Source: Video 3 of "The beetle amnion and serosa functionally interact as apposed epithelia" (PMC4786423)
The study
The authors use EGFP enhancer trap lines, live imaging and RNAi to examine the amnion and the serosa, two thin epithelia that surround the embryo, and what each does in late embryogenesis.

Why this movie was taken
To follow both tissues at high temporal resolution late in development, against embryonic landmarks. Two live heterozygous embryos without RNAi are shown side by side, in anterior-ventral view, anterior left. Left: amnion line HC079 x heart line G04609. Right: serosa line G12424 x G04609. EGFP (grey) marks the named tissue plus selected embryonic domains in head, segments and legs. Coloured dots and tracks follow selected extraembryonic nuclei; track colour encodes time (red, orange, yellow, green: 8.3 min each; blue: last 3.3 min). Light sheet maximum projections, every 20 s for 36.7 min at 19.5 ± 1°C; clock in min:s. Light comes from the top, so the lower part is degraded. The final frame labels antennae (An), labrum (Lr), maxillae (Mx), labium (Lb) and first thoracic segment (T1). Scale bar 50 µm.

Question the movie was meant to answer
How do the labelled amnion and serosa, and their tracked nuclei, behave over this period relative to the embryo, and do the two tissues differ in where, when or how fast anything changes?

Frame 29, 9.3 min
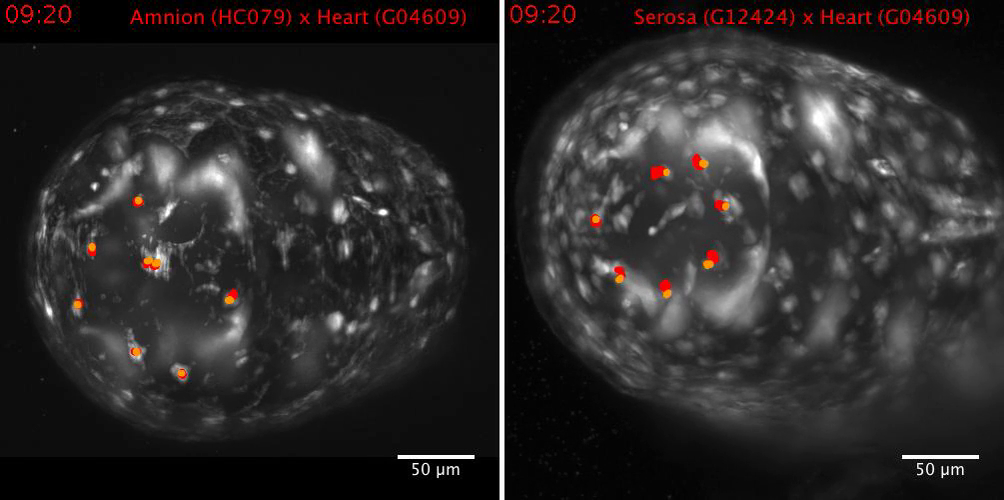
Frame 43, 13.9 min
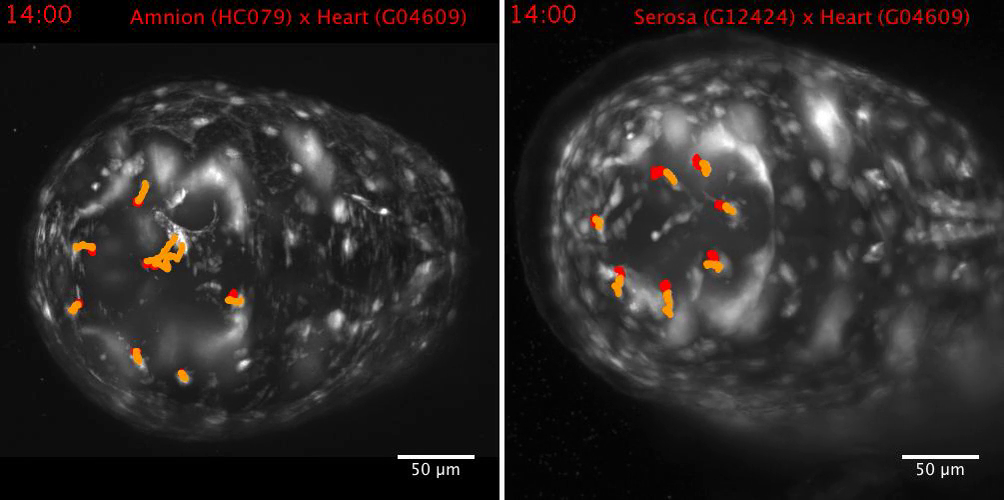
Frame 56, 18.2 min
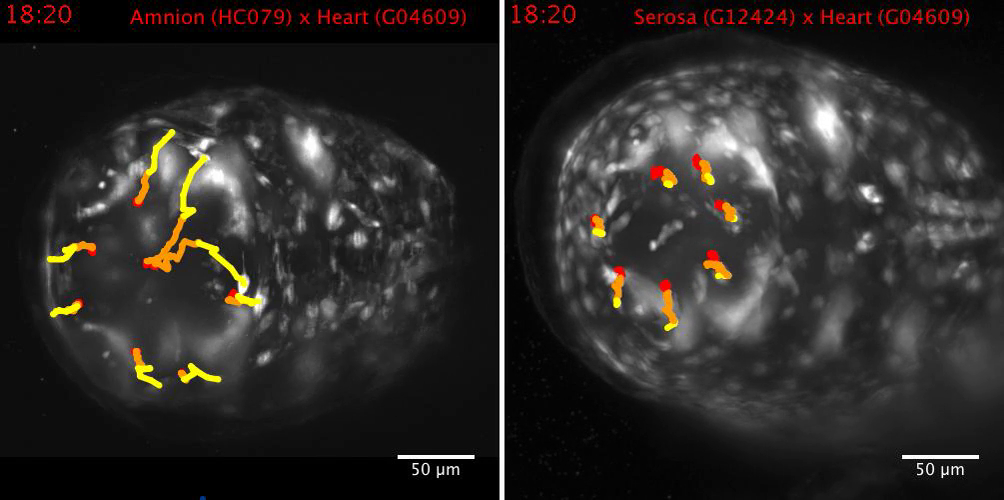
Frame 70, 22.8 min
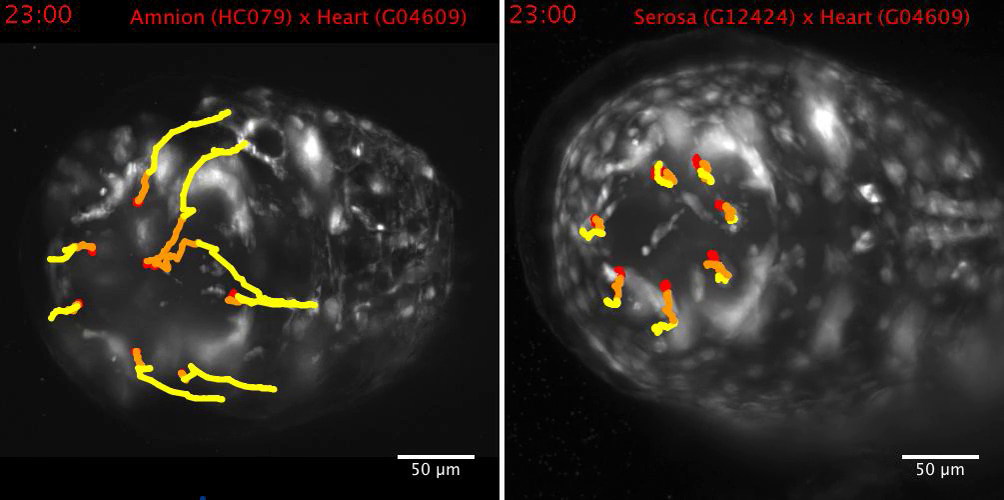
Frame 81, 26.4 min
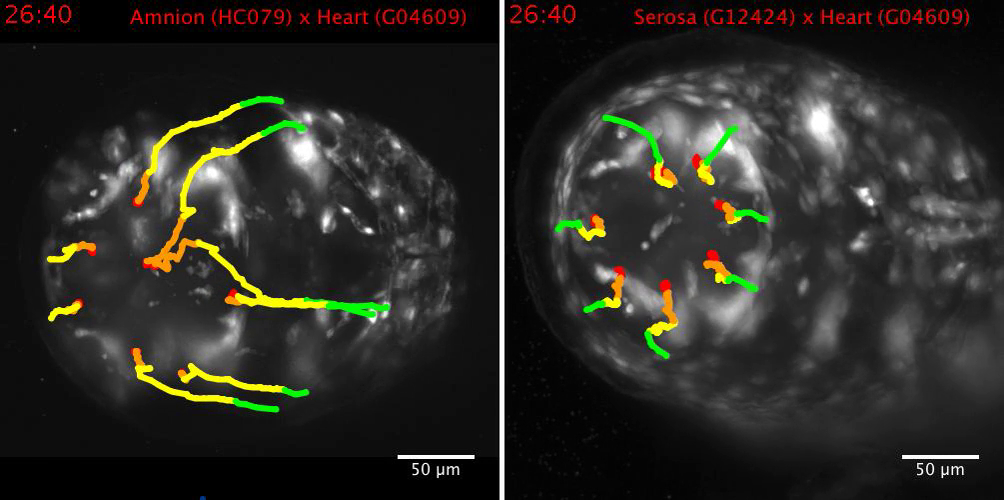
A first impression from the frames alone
The amnion opens and clears the head while the serosa over the same region is still in place. Amnion nuclei begin dispersing at about 12-14 min and are far apart by 18 min. Serosal nuclei over the equivalent head region show only small, partly head-shared shifts until about 24.5 min, then scatter. If stages match, the inner tissue opens first, so the serosa cannot be what tears the amnion, and the amnion may start withdrawal. This is a comparison of one embryo per tissue, so the order is inferred, not seen within one animal.

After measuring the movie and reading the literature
Inner egg membrane opens before the outer one
In two beetle eggs filmed side by side, one per membrane, the inner membrane (amnion) starts opening over the head about ten minutes before the outer one (serosa) on the matched clock, as the source paper itself reports and plots.

Before a Tribolium embryo can close its back, the two membranes around it must open beneath the head and pull away. The first reader saw the amnion opening while the serosa, in another embryo, stayed in place. No animal here carries both labels, so the order itself is untested.

The observation holds, for one embryo per tissue. Distances between tracked amnion nuclei are flat for 8.3 min, then grow by 2.3 µm/min until 16.3 min and 9.1 µm/min afterwards; serosal nuclei separate at under 1 µm/min until about 20 min and at 9.3 µm/min only from 24.7 min. At 18.3 min, 6 of 8 amnion nuclei but 2 of 7 serosal nuclei have dispersed more than 10 µm once common motion is removed.

Some measurements cut the other way. At 16.3 min the counts are 4 of 8 against 2 of 7, and raw displacement does not separate the tissues at all (5 of 8 against 6 of 7). The serosa's early shift is only partly shared with the head: it exceeds head motion by 7-8 µm. Its spread passes 3 µm slightly before the amnion's. The clear contrast comes after a sharp step that the reader missed: in one 20-second interval, 16:20-16:40, the amnion embryo's membrane outline collapses inward by up to 13 µm while background specks stay still. Video 2 shows a similar slow-then-fast opening in another animal. I do not call the collapse serosal rupture, because in the serosa embryo the membrane draws in gradually before that tissue visibly opens.

The interpretation is partly supported. Population data agree with the amnion opening first: rupture initiation takes 12.25 min (n = 28) in the amnion cross and 7.00 min (n = 30) in the serosal cross. But the two embryos were matched at the end of the clip, and the amnion cross develops faster. Cause is not tested by timing: a tense serosa could pull open a weaker amnion. The paper's Tc-zen2 RNAi embryos, in which the serosa condenses over an unopened amnion, suggest that serosal pull alone is not enough.

None of this is new. The abstract, text, Fig 4F-G and Fig 4-supplement 1 state and plot the order with these same two embryos, at 9:00 and 20:00. Methods even name a sudden collapse as one sign of rupture. Other papers opened add no direct two-colour test. What I add is small: rates, counts and the time of the collapse.

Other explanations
1. Stage mismatch of these two embryos (about 10% as the whole explanation). For: one embryo per tissue, end-point matching, a faster amnion cross, durations of about 3.5-35 min. Against: the difference in duration remains after the paper's rate normalisation.

2. Detection bias (about 10%). For: the amnion cap is bright and sparse so a hole shows early; serosal cells are dim over the head and the paper notes they lose peripheral signal before rupture. Against: serosal nuclei and streaks over the head change little before about frame 60.

3. The serosa pulls open a weak, attached amnion and then opens itself. Same order, different cause. Not excluded by timing; the unopened amnion under a condensed serosa in Tc-zen2 RNAi speaks against serosal pull being sufficient.

4. The early serosal shift is hidden opening (about 10%). For: 2 of 7 nuclei exceed 10 µm and 3 of 7 move outward by 16.3 min; the shift exceeds head motion by 7-8 µm; two outline radii shrink, 208 to 196 and 217 to 191 px, by frame 52. Against: it is mainly a one-way shift of the set (14.7 µm common, median 17 µm), and it stops from about frame 50 to 60.

5. Stage drift or splice: rejected (specks still; no repeated frames).

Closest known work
PMC4786423 (opened; the source) is the nearest: same result, same embryos, same conclusion. Left as new: only the dispersal rates and counts, the time of the collapse (16:20-16:40), and the caution that counts barely differ before it.

PMC3828757 (opened, passages): withdrawal starts with serosal rupture under the head; no amnion marker and no order.
PMC4117572 (opened, passages): serosal line G12424 and serosal rupture as a stage at 72% of development; nothing on the amnion opening first.
PMC9574626 (opened, passages on rupture sought) and PMC11274815 (opened, no match for rupture): no further test of the order found.
Five searches gave no two-colour test; they cover only titles and abstracts in open PMC.

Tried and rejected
Optical flow printed nothing and was dropped. The first tip-linking scheme lost nuclei at fast jumps and was replaced. The first patch-correlation script failed and was rerun. Rejected: duplicated frames or a splice and stage drift (specks 0 px). Withdrawn: my assumption that the early serosal shift is all shared with the head; landmark tracking shows it exceeds head motion by 7-8 µm. Raw displacement as a discriminator: rejected, 5 of 8 against 6 of 7 at frame 50. Video 1 gives only the time of rapid change, frames 212-221, too coarse for a lag of minutes. The outline radius is unreliable on some rays of the serosa panel (cut at the frame edge), and one landmark (T1 spot) matched poorly at frame 51 (0.59).

